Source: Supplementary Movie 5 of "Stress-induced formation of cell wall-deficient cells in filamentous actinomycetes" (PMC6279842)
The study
The authors examine how filamentous actinomycetes, soil bacteria that normally grow as branching hyphae with a cell wall, respond to hyperosmotic stress, mainly in Kitasatospora viridifaciens. They film cells from stressed cultures and compare strains isolated from them.

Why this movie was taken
It is one of three time-lapse movies of strain M2, a K. viridifaciens line isolated after prolonged culture in high-sucrose medium. M2 was grown for 48 h in LPB (0.64 M sucrose, 25 mM MgCl2), spun down, resuspended in fresh LPB, diluted and placed in a chamber slide at 30 °C. No antibiotic or lysozyme is mentioned for this recording. Single panel, grey-scale transmitted-light view; no fluorescent marker. Inverted microscope, 40x water objective; z-stacks (1 µm spacing) every 5 min, with in-focus planes combined as average intensity projections. The printed clock runs from 0 to 700 min over 141 frames. Scale bar 5 µm.

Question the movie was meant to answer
What do individual M2 cells do over time in high-sucrose medium, and how do their shape, size and number change, if at all?

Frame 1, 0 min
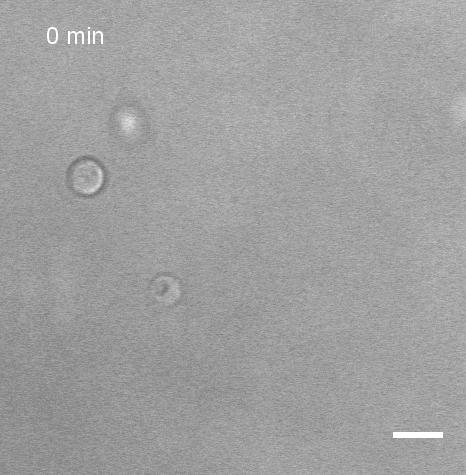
Strain M2 descends from a bacterium that normally lives as walled, branching hyphae. Those hyphae extend at their tips, where the polar protein DivIVA directs insertion of new peptidoglycan, and the wall both holds turgor and sets the tubular shape. Here M2 appears as isolated round cells with no hypha in view: two in focus, about 4 and 3 µm across, and a third lying above or below the focal plane. A sphere is the shape a membrane-bound cell takes when no rigid wall imposes another, so these cells are probably wall-deficient, though transmitted light cannot show whether some peptidoglycan remains. The 0.64 M sucrose would then do part of the wall's job, balancing the cytoplasm osmotically so the membrane does not burst, while magnesium helps stabilise it. The smaller cell contains a darker spot, perhaps a vesicle or an uneven patch of cytoplasm.

The experiment asks whether such cells merely survive, rebuild a wall and return to hyphal growth, or proliferate as they are. In other wall-less L-forms, excess membrane synthesis raises surface relative to volume, and cells multiply by blebbing, tubulation or irregular splitting without FtsZ-based division. At this moment the cells are intact and separate, and a single frame cannot yet tell whether they are growing.

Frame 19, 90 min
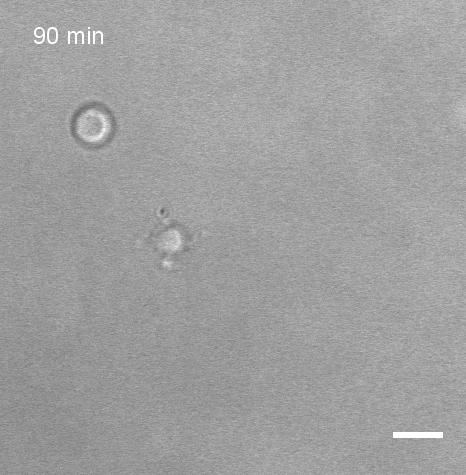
The smaller cell deforms, sheds or extrudes small bodies, and then rounds up again. It is still round at 5 min, when its internal dark spot persists, so that spot is a real structure, perhaps a vesicle. By 15 min it has lost its round outline and carries an irregular protrusion. Such flexibility supports the idea that no rigid wall confines this cell. Excess membrane drawn out into blebs, as in other L-forms, would explain it. By about 75 min it is a compact sphere about 3.2 µm across, with several satellites and one distinct body at its edge.

A tiny dark body beside it is probably not one of its products: it is already there at 5 min, before the cell deforms, and a faint strand appears between them only at 15 min. It may be a particle or debris to which the cell sticks.

Partial lysis is the main alternative, since the cell was ragged from 20 to 60 min, but recovery of a round body favours a surviving cell. Whether the satellites are detached or viable is unresolved. The larger cell stays a smooth sphere, widening by no more than about 0.2 µm, and the third cell has left view, probably by drifting.

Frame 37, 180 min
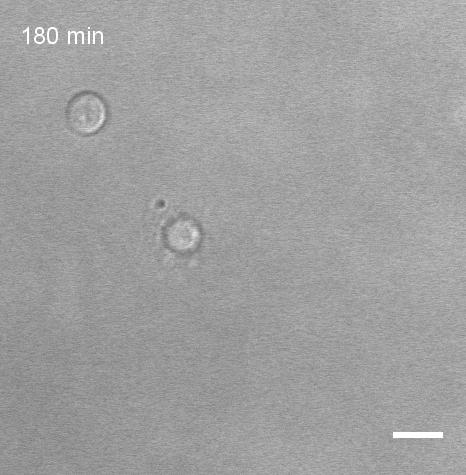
The smaller M2 cell is growing. Its sphere widens steadily from about 3.2 µm at 75 min to 3.5 µm at 110 min and nearly 3.8 µm at 180 min, about a 60% gain in volume if it is spherical. Focus does not explain this, because the larger neighbour in the same frames widens only from about 4.0 to 4.2 µm. A cell that enlarges smoothly after deforming has kept a sealed membrane and is making new cytoplasm and membrane, although water uptake could add to the swelling. This argues against the earlier deformation having been lysis.

Small bodies stay clustered around it. One, at the cell's edge since about 75 min, stays in contact with it and appears to enlarge to just over 1 µm, so it may be a bud or daughter rather than inert debris. The dark body does not grow, and it stays almost in place as the cell shifts beside it, which suggests that it is stuck to the chamber. Thin tethers or sticky material could hold the remaining satellites.

The larger cell stays spherical, without budding or extending a hypha, so shape change is not synchronous between these cells.

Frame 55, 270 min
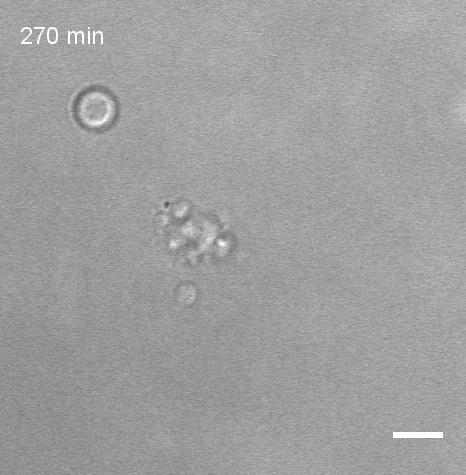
The smaller M2 cell, having grown to about 3.9 µm by 190–200 min, now breaks up into a cluster of lobes and small rounded bodies. It bulges at one side from 195 min, loses its outline by 210 min, and by 270 min the cluster spans roughly 8 µm. Growth followed by sudden loss of the sphere would fit membrane accumulating faster than volume until the surface can no longer stay round.

Splitting one sphere into many small ones requires much more membrane for the same volume, which fits surplus membrane synthesis driving irregular L-form-like scission without a division ring. Fragmentation during lysis remains possible, but the pieces stay refractile and rounded, suggesting that at least some keep sealed membranes and cytoplasm.

The body carried at the cell's edge since about 75 min separates between 215 and 245 min and becomes an independent sphere, about 2.3–2.5 µm wide and 6 µm from the cluster's centre at 270 min. As it was little over 1 µm wide when attached, it has enlarged, by growth or swelling, and is the best progeny candidate so far. Viability would also require a chromosome, which is not visible here.

The larger cell remains a single sphere.

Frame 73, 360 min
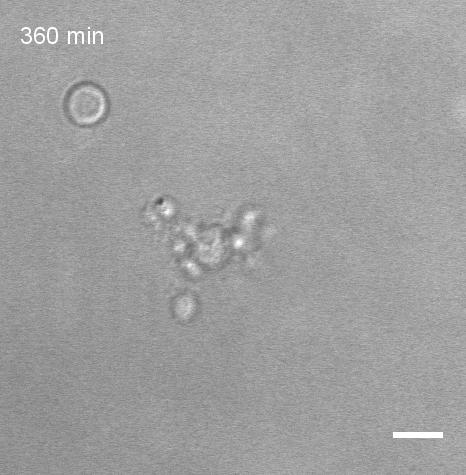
The fragmenting M2 cell is resolving into a loose colony of rounded bodies around a larger core, and the material as a whole has grown. Until about 315 min the lobes keep rearranging in a tight cluster. From about 335 min a core is distinguishable again, close to 4 µm wide, as large as the sphere that broke up, although many bodies have been shed around it. Subdivision alone could not leave so much, so a main body survived or re-formed and the lineage gained volume. By 345 min several rounder lobes, roughly 1–2 µm across, stand out at its edges, and the span grows from about 8 to 13 µm.

The separate sphere also grows, from about 2.4 µm at 270–280 min to 3 µm at 360 min. Its outline is briefly angular at 350–355 min, an early sign that its shape is becoming unstable. Growth of both parent and daughter fits continued synthesis of membrane and cytoplasm better than dispersing lysis debris.

The small group beside the dark body gains larger rounded lobes, perhaps still held by fine strands. The larger neighbour remains an undivided sphere, little wider than before, so proliferation is not shared by every cell.

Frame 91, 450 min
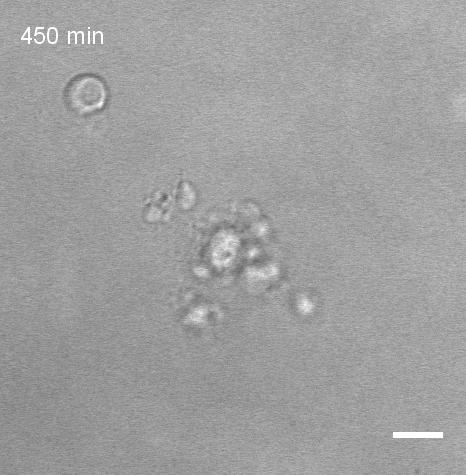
The separate sphere, until now the best progeny candidate, is itself dividing up, so shedding appears to have passed to a second generation. It becomes oval by 375 min and loses its outline by 380–390 min, then at 405 min is a rounded body flanked by two smaller ones, and by 450 min an irregular cluster. Like its parent it grew before it deformed, which suggests that it inherited working cytoplasm and membrane synthesis, probably with a chromosome. Fragmentation of a dying cell remains possible.

The main colony also keeps producing bodies. One leaves its edge around 390 min and reaches about 9.5 µm from the core by 450 min, probably drifting free once any tether weakened. The lobes beside the dark body become elongated, one nearly 3 µm long. The core persists, though lobed at 435 min, and is still about 4.5 µm wide at 450 min, so it replaces what it sheds. The whole group now spans about 20 µm.

The larger neighbour, smooth until about 400 min, begins to change too. From about 420–430 min one side flattens, and by 450 min that side bears a shallow dent with a bright rim. It too has a deformable surface, but it has not divided.

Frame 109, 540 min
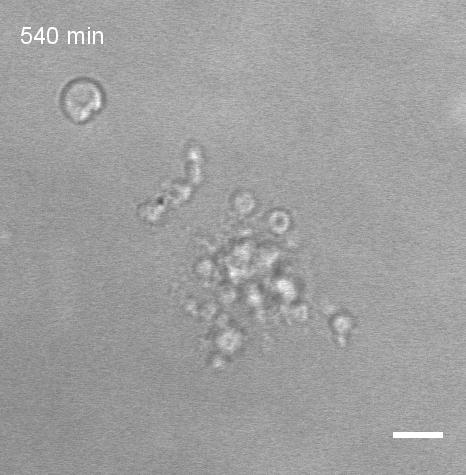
Several M2 bodies have become hollow-looking, which suggests vesicles inside them. One about 3 µm wide beside the core is a bright ring with a dark centre at 460–475 min, then a C shape by 480–485 min. The drifting body looks similar at 465 min. Two lobes at the colony's edge have rounded into separate spheres of about 2.5 µm, and one has a dark centre from 505 min while its sister in the same frames does not, so focus alone is unlikely to be the cause. In related L-forms of this species, the membrane folds inward to form internal vesicles (PMC9500057); surplus membrane could be stored this way.

The core is still round near 495 min, nearly 5 µm wide, then has no clear single outline by 535–540 min, so the main body is probably breaking up. Beside the dark body, an elongated lobe rounds off a bead at its end by 505 min and is a beaded chain by 525 min. A walled hypha would stay a smooth, stiff tube; beading suggests a flexible membrane tube pinching into vesicles.

The colony spreads from about 20 to 26 µm. The larger neighbour, still undivided, develops a clear notch at its dented side from about 460 min.

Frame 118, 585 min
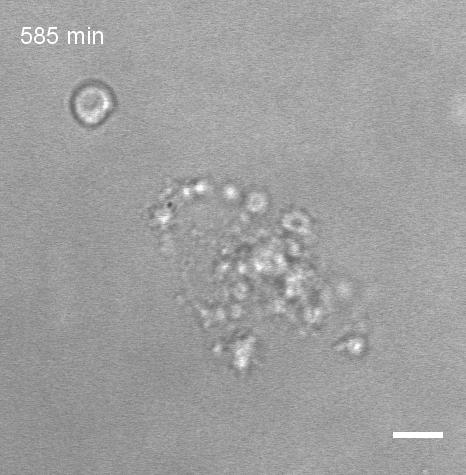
The tube-like lobe beside the dark body has resolved into separate beads, which strengthens the reading that surplus membrane pinches into vesicles. Within about 10 min of 540 min it straightens into a row of roughly 1 µm bodies. By 585 min they form a curved line, with the end bead about 3 µm from the next, too far to be a continuous tube, though a thin tether could still join them.

The hollow sphere at the colony's edge keeps its dark centre in every frame and widens from about 2.8 to 3 µm or more, becoming oval, while its sister stays evenly bright and round. A lumen that lasts this long through changing focus is probably a real internal vesicle, and its filling could help enlarge the cell without new cytoplasm. The older separate sphere alternates between round and irregular, and the drifting body's bud does not persist as one stable bud; it is round around 570–580 min, then carries a pointed tail, so deformation is partly reversible.

The core is now many small bodies and fine granules. The colony's span stays near 25 µm, so it is subdividing more than spreading. Some granules may be lysis debris. The larger neighbour remains undivided, with its notch still present.

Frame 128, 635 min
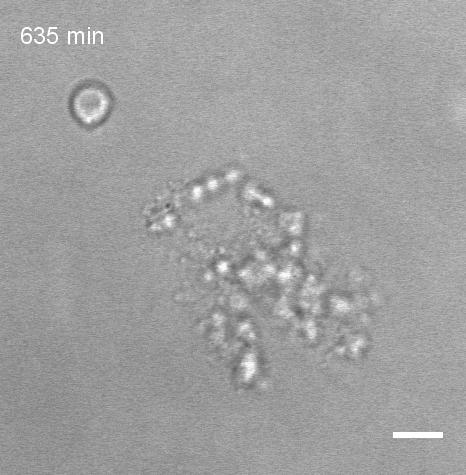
The hollow sphere at M2's edge loses its internal vesicle. Its dark centre is plain at 595 min, becomes a crescent at 600–605 min and is gone by 610 min, after which the body is evenly bright and about 2.8 µm wide. The vesicle may have opened to the outside or collapsed; no released body is visible. The sphere stays round until it becomes angular at 635 min.

Its sister is slightly oval by 625 min, then by 630–635 min turns into a two-lobed body about 3 µm long. A long rounded phase ending in abrupt deformation would fit membrane accumulating faster than volume until the sphere becomes unstable, though separation is not yet visible. On the far side of the colony, the descendant of the older separate sphere is drawn out into a long, tapered body from about 620 min.

The beads remain a row of three and the end bead has come back closer, about 2 µm from the next, so a tether or shared adhesion probably links them. None has clearly grown. The drifting body has become a small irregular cluster.

The colony spreads slightly, amid granules that could be debris. The larger neighbour remains undivided, its notched side now more of a point.

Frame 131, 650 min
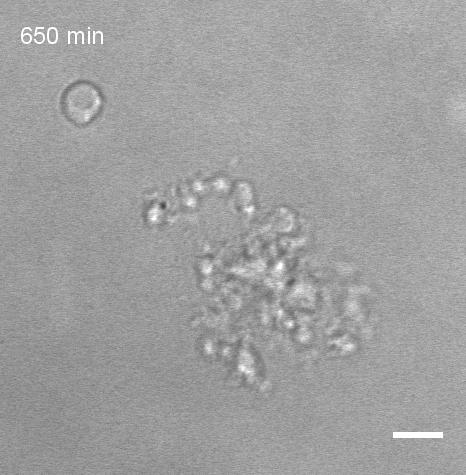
The sister sphere at the colony's edge goes on deforming and ends up unequal. Its two-lobed body is still waisted at 640 min, becomes a knobbly rod about 3 µm long by 645 min, and at 650 min is an oval body with one small refractile knob at its end. Without a division ring to set the middle, a pinching membrane tube can yield products of very different size. The knob is not visibly separate, so scission is not shown. The angular neighbouring sphere is nearly round again within 5 min, so its distortion has so far been reversible.

The row of three beads bends while its spacing stays near 2 µm, which supports a flexible tether over independent drift, though no strand is resolved.

Within the colony, bodies rearrange too quickly, and with too much change in focus, to count new ones. Its span stays near 25 µm. The larger neighbour remains undivided, but it is not a perfect sphere: the side that was notched is drawn into a blunt point.

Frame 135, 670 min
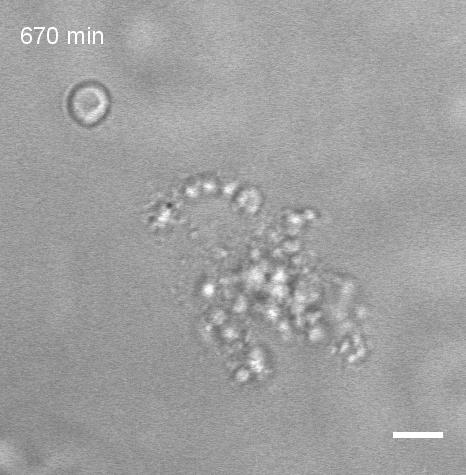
The neighbouring sphere at the colony's edge is now breaking up. It was round at 650 min, but within 5 min it stretches into a body about 3 µm long with a tapered end. By 670 min two small refractile lobes and a few bodies beside them occupy its place. Its earlier angular shape was reversible, so deformation can precede scission without at once committing the cell to it.

Its sister rounds up to about 2.5 µm but does not lose its projection: a short tail toward the colony shows at 660–665 min and is indistinct only at 670 min, probably because focus changed. A tail that outlasts the rounding of the body would fit surplus membrane held in a narrow tube while tension makes the rest spherical.

The drifted group briefly shows a curved, tube-like form about 3.5 µm long at 655 min, then an arc of submicron to micron-sized bodies by 670 min. This again suggests a membrane tube pinching apart, although aligned vesicles could mimic it.

The three beads hold their roughly 2 µm spacing without clear growth, and the larger neighbour remains undivided.

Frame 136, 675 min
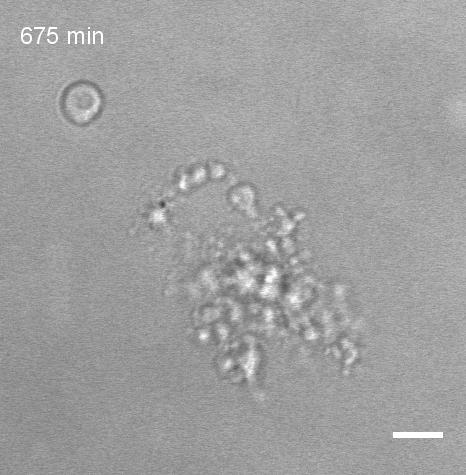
The sister sphere still carries its tail: it is pear-shaped, with a body about 2.5 µm wide and a tapered extension toward the colony, roughly 3.5 µm in total. A membrane neck extending from a still-rounded body fits surplus surface being drawn into a tube, although a tether to other bodies could also be pulling it out. No bleb has separated.

The fragmenting neighbouring sphere now has short arms forming a Y. Connected, branching lobes suggest that its breakup is incomplete, so its pieces may still share cytoplasm; overlapping vesicles could look the same. On the opposite side of the colony, the descendant of the older separate sphere is again a long body of about 4 µm, as it was on and off earlier, so this is not a new event.

The three beads swing away from the sister sphere, the near one by about 1 µm and the far one by nearly 3 µm, and their spacing shortens to about 1.5 µm. A larger movement at the free end fits a flexible row that turns about its near end and perhaps tilts out of the focal plane. The larger neighbour remains undivided.

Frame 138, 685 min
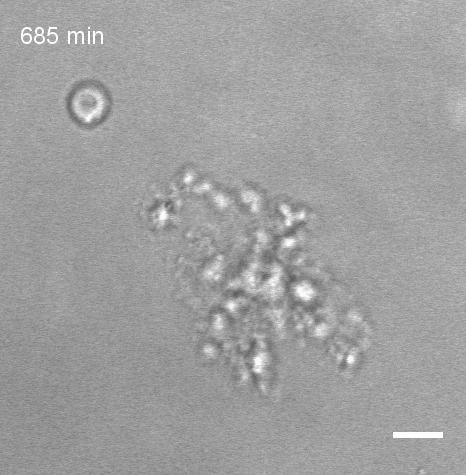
The sister sphere at the colony's edge continues to deform without visibly dividing. At 680 min it still has a round body about 2.5 µm wide with a small knob on the tail side, and by 685 min it is a bent, comma-like body. The tail has therefore lasted across several time points, as expected if surplus membrane keeps it from rounding up. Focus shifts at 685 min, so its apparent loss of volume is not reliable.

The three beads swing as a unit: the far bead moves more than 3.5 µm within 5 min while the one nearest the dark body moves less than 1 µm, and spacing stays near 2 µm. The row pivots about that end. A faint line runs from the nearest bead to the dark body at 680 min, and the dark body has hardly moved for hours, so it is a likely anchor.

The fragmenting neighbouring sphere is again a clear Y after blurring at 680 min, which favours lobes that are joined, or firmly stuck together, over chance overlap. The stretched body on the opposite side shortens, then looks elongated again. The larger neighbour remains undivided.

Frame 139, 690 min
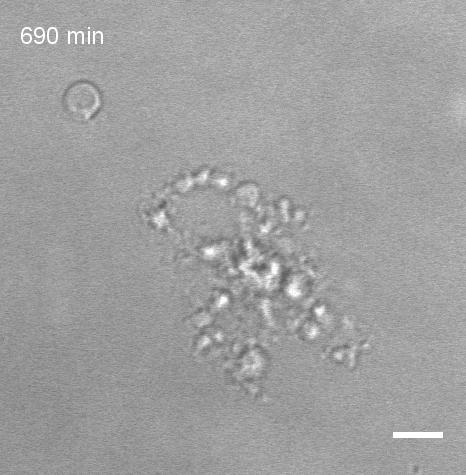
The breaking-up sphere at the colony's edge has probably moved from joined lobes toward separate products. Its Y now appears as a rod about 2 µm long beside a round body, with a visible gap between them. Pinching of the neck would explain this, though a thin tether or a tilted Y leaving the focal plane would look similar.

The sister sphere is again a round body about 2.4 µm wide with a short tail toward the colony, so its comma shape was reversible and the small volume at 685 min was indeed a focus effect. The stretched body on the opposite side has also rounded, to nearly 3 µm, with an uneven interior. Rounding would be expected of a flexible, still-sealed membrane, although viewing angle could contribute.

The three beads bow into an arc: the far one swings back about 2 µm, the anchored end barely moves, and spacing stays near 2 µm, again fitting a flexible tether. The larger neighbour remains undivided; its thinner, smaller outline reflects focus.

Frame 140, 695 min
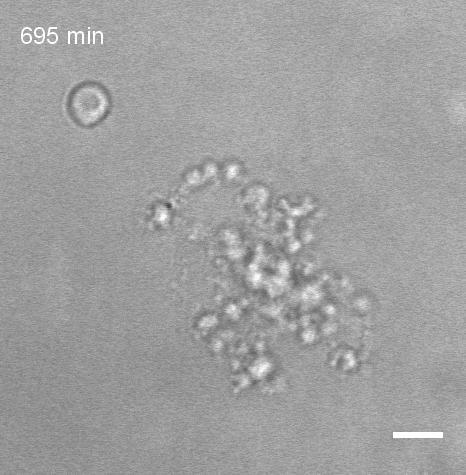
The stretched body on the colony's far side did not keep the rounded form it had at 690 min: it is now a dense part about 2 µm wide, with small lobes and fainter bodies around it. This fits another surplus-membrane cell passing from rounding to blebbing. Focus shifted too, so the satellites may have been present already, and scission is not shown.

In the breaking-up sphere, the rod and round body keep their gap while moving together about 2 µm toward the core. A branched form about 3 µm across now lies just outside them. It could be another lobe coming into focus or the Y tilting back into view, so full separation is less certain than I suggested.

The three beads stay about 2 µm apart. The faint granular strand between the nearest one and the dark body, seen also at 680 min, is visible again; its return along the same line makes a tether more likely than chance specks. More round bodies are distinct across the colony, but five minutes is too short to call this multiplication. The larger neighbour remains undivided, and its wider outline reflects focus.

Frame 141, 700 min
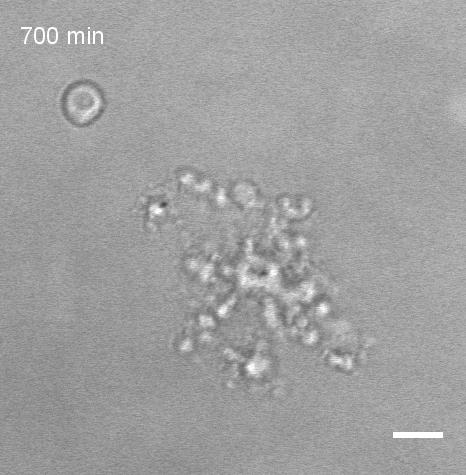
The M2 colony ends the recording still reshaping. In the core, a body that was round is now a rod about 2 µm long, and another elongated body lies nearby. Both could be surplus membrane drawn into tubes, or bodies tilting into focus. The branched form beside the breaking-up sphere has become a cup with two lobes, so it remains unclear whether that cell has fully separated.

The sister sphere is round again at about 2.4 µm. The three beads swing toward it: the far one moves nearly 3 µm and the near one less than 1 µm, with spacing unchanged, so the flexible link holds, although the strand to the dark body is no longer distinct.

Over 700 min, one 3 µm sphere grew, then gave rise to dozens of bodies spread over about 26 µm. At least one separated body grew and fragmented in turn, and some held a vesicle-like lumen, without any visible hypha. That fits L-form-like proliferation, but viability and chromosome inheritance are not shown. The larger neighbour never divided, but from about 420 min it flattened, notched and became pointed on one side, so individual cells differ in how far deformation goes.

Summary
M2 descends from walled, hyphal bacteria but appears here as isolated spheres, probably wall-deficient, with 0.64 M sucrose replacing the wall's protection against bursting. Without a rigid wall, surplus membrane can deform a cell and pinch off pieces without a division ring; in other L-forms this drives proliferation (PMC4244569), and it is my inference here. One sphere deformed by 15 min, was round again by 75 min, and grew from about 3.2 to 3.9 µm by 200 min while carrying a small body at its edge. From about 210 min it broke into lobes. The edge body separated, grew to 3 µm by 360 min and fragmented at 375–450 min. Meanwhile a core of about 4 µm persisted among shed bodies and lost its outline by about 540 min. Several bodies became hollow-looking at 460–605 min, probably with internal vesicles; one lost its lumen at 600–610 min. A tube-like lobe became a row of beads at 505–585 min. Late-formed spheres deformed at 625–700 min, and one broke up. The colony ended about 26 µm across. A larger neighbour never divided, but became flattened and notched on one side from about 420 min.

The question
The movie answers largely. One M2 cell in high-sucrose medium grew as a sphere (75–200 min), became a cluster (360 min) and then dozens of rounded or irregular bodies (635–700 min), mostly 1–3 µm or smaller, with no visible hypha. Growth before and after fragmentation, including that of a daughter, favours L-form-like proliferation over simple break-up: the core at 360 min was as wide as the whole parent sphere, and the daughter and shed lobes came in addition. The neighbour widened by only about 0.4 µm over 400 min. Exact numbers, individual scissions, viability and chromosome inheritance remain unresolved. Averaged z-planes and 5 min intervals limit them, some enlargement may be swelling, and fine granules may include lysis debris. One lineage cannot give a frequency.

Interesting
One sphere held a dark lumen for about 100 min (505–605 min) while its sister in the same frames did not. A persistent internal vesicle is likely; its contents are unknown. K. viridifaciens L-forms elsewhere form such vesicles by inward folding of the membrane (PMC9500057), and in Listeria L-forms only smaller vesicles formed inside the primary ones were viable progeny (PMC5123018). Cytoplasmic GFP with a membrane-impermeant dye would show whether the lumen is outside fluid, and whether its loss is opening or collapse.

The larger neighbour stays undivided for 700 min beside an active lineage, yet flattens and notches late. It may be slow, damaged, lacking a chromosome, or making too little surplus membrane. The deformation is clear, its cause unknown. Membrane, DNA and viability dyes, followed for longer, would separate these.

Three beads keep roughly 2 µm spacing while swinging about the end near the dark body (675–700 min), with a faint strand at 680 and 695 min. In Listeria L-forms, beads on membrane tubes can share cytoplasm (PMC5123018). I am moderately confident of a link, but not of its nature. Membrane dye, DNase and photobleaching of cytoplasmic GFP would test it.

